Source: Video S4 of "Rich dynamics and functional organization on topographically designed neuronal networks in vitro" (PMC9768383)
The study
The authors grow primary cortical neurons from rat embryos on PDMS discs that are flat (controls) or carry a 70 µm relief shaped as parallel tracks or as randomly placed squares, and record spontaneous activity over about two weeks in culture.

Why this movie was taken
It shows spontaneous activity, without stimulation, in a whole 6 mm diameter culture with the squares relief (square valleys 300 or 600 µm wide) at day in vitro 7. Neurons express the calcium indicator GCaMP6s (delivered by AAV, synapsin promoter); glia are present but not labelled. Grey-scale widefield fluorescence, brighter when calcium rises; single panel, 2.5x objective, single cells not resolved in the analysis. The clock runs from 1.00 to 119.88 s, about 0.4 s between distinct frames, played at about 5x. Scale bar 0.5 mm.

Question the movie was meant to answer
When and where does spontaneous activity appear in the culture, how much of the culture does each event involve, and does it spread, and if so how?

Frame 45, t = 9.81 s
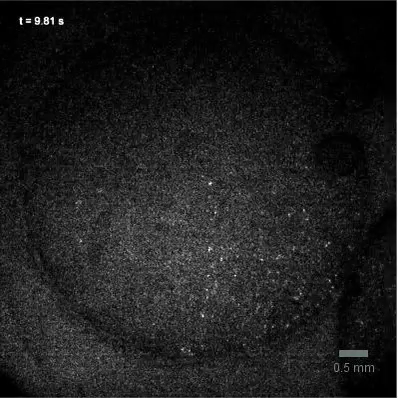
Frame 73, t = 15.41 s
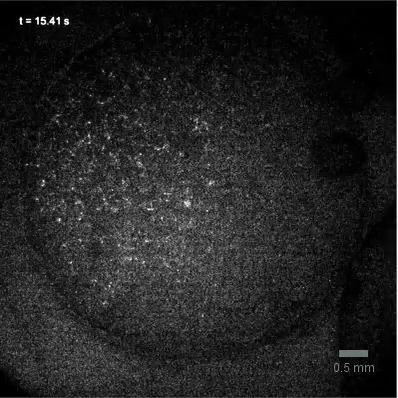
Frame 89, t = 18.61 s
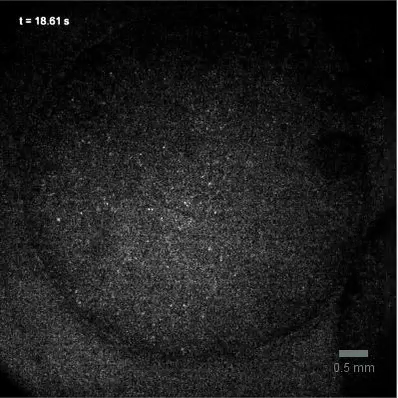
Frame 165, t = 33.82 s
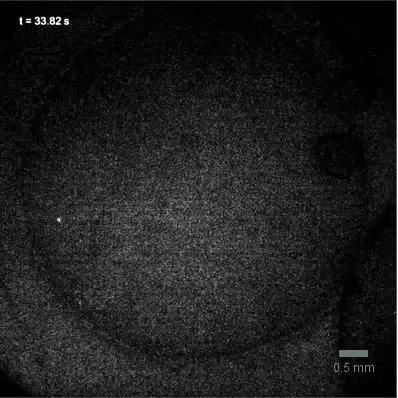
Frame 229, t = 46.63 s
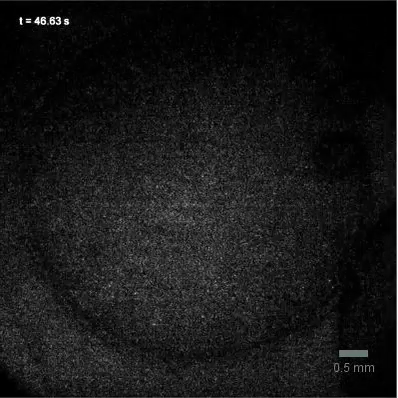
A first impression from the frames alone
One continuous-looking culture contains two neuronal communities that mostly burst separately. Seen: the lower right bursts at about 8 s and 41 s and stops near the middle. The left, top and centre burst at about 13.5 s and 67 s and leave most of the lower right dark. By the earlier counts in the notes, each type of burst reuses over 80% of its own cells, but few cells join both types. Missing indicator is not the cause, because the cells silent in one type glow in the other. Established: cortical cultures of this age often produce bursts that invade most of the network. Inference: a stable weak-coupling border crosses the disc. It could come from the relief, uneven plating, axon routes or alternating recovery.

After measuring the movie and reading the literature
Two parts of one culture mostly burst separately
In one week-old nerve-cell culture on a patterned disc, four of five large bursts stayed mostly in either the lower right or the rest, while the fifth passed along the bottom from one part into the other, so the border leaks.

The first reader saw a real pattern but drew the border too firmly, and the tests for a stable, relief-set border cannot be run: there is no longer recording of this disc, no relief map, and no flat-control movie.

Seen. In two minutes the disc produces five large bursts. Two (about 8 and 41 s) start at the right edge, move left and stop near the middle; two (about 14 and 67 s) start at the left and fill the left, top and centre. Of 71 lower-right spots, 67 and 64 fire in the first type, only 3 and 15 in the second. Each type mostly reuses its own cells: 83 of 87 spots of the second right-sided burst were in the first, though only 83 of 110 the other way; 348 of 371 and 348 of 390 for the left-sided pair. Overlap is 25 and 28 spots, where independence predicts 84 and 71. Missing indicator is excluded, because cells silent in one type are bright in the other.

Against a firm border. It is a band: 22 of 51 spots in a 1 mm strip join both types. The second left-sided burst reaches 11 lower-right spots late. The fifth burst crosses outright: it begins lower left at 93.5 s, runs along the bottom and reaches the right edge by 97.5 s, taking in 72 of 83 lower-right core spots and 40 of 58 lower-left ones, but 10 of 231 upper ones. The lower left also fired alone at 107 s. Three leaky regions describe this movie better than two.

Inferred. Patchy, weak coupling in a young network fits best. Recovery is not excluded: the order was strictly alternating, and the silent cores were never seen to fire again at intervals as short as those at which they stayed dark. Against it, 25 other spots fired again after about 7 s. The cause is untested. An apparent cell-density gap at the border is not established, because artificial spots are also harder to detect there.

Elsewhere, one DIV 14 tracks culture (two movies) shows single-region and joint bursts side by side. The source paper already makes the general point with this video: young squares cultures burst in specific regions or as a whole, about 190 bursts form three groups, and interacting microcircuits are proposed (Fig. 3). Bottlenecks between subnetworks are known elsewhere (PMC6783273). New here are only the counts, the band and one crossing in one culture.

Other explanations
1. Alternating recovery is the main cause (about 0.2). FOR: strict A-B-A-B-A order, though any 3 A and 2 B events give it 1 time in 10; upper cells silent in A3 had burst about 28 s before and their only measured interval is 52 s; lower-right cells silent in B1 had burst about 7 s before and in B2 about 26 s before, with a shortest observed interval of 33 s. So recovery is not excluded for the two cores. AGAINST: 25 spots, 16 of them in the 1 mm band, fired in A1 and rose again in B1 about 7 s later, and 40 of 58 lower-left B-core spots fired again about 27 s after B2. These are other cells than the silent ones.
2. The relief draws this particular border (about 0.15, compatible with the main explanation). FOR: partial bursts mark the topographic cultures, controls burst as a whole. AGAINST: square valleys are small islands in a continuous sheet (Fig. 3B), the paper's DIV 14 squares modules did not follow the squares, and visible relief lines do not obviously trace the border (by eye). No relief map of this disc.
3. Sparse cells at the border (about 0.1): the detected dip is at least partly lower detectability.
4. Missing indicator, light, compression or motion (below 0.02): excluded by checks.
5. Two unconnected networks (below 0.03): contradicted by A3 and the band.

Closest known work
PMC9768383 (source, opened) is nearest: same movie and same general result, region-confined recurring bursts with some whole-culture bursts. Left as new: spot-level counts, the mixed band and one described crossing in this movie.
PMC6783273 (opened, passages): cultured rat cortical networks; in the model, isolated neurons with large fields bridge weakly connected subnetworks and form propagation bottlenecks. Same idea; differs in cause (migration and outgrowth, no relief) and in method.
PMC5549760 (opened, passages): spatially segregated functional communities initiate bursts that fall in under 10 classes; about initiation, not two regions bursting apart.
PMC6554329 (opened, passages): burst initiation zones and inhomogeneous recruitment on whole-network arrays; separate regional bursting not in the passages read.
PMC4175468 (not opened, search abstract): two physically confined, connected PDMS compartments, an engineered analogue.

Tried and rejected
Quadrant traces hid the mixed band. ROI means at the paper's scale were too insensitive (A2 and A3 in under 2% of lower-right ROIs), so their nulls are not used. A derivative-based ROI analysis found no events even in the main movie and then failed; replaced by spots. A low-density border gap was tested by injected spots and dropped. Carry-over of A1 calcium into the B1 window and blur between neighbours were tested as causes of shared spots; requiring a fresh rise left 25 of 29, and only 5 of 25 have a near neighbour. My earlier statement that recovery alone is unlikely is narrowed: the refiring cells are not the silent cores. Front speeds are not interpreted (0.4 s frames plus smoothing).

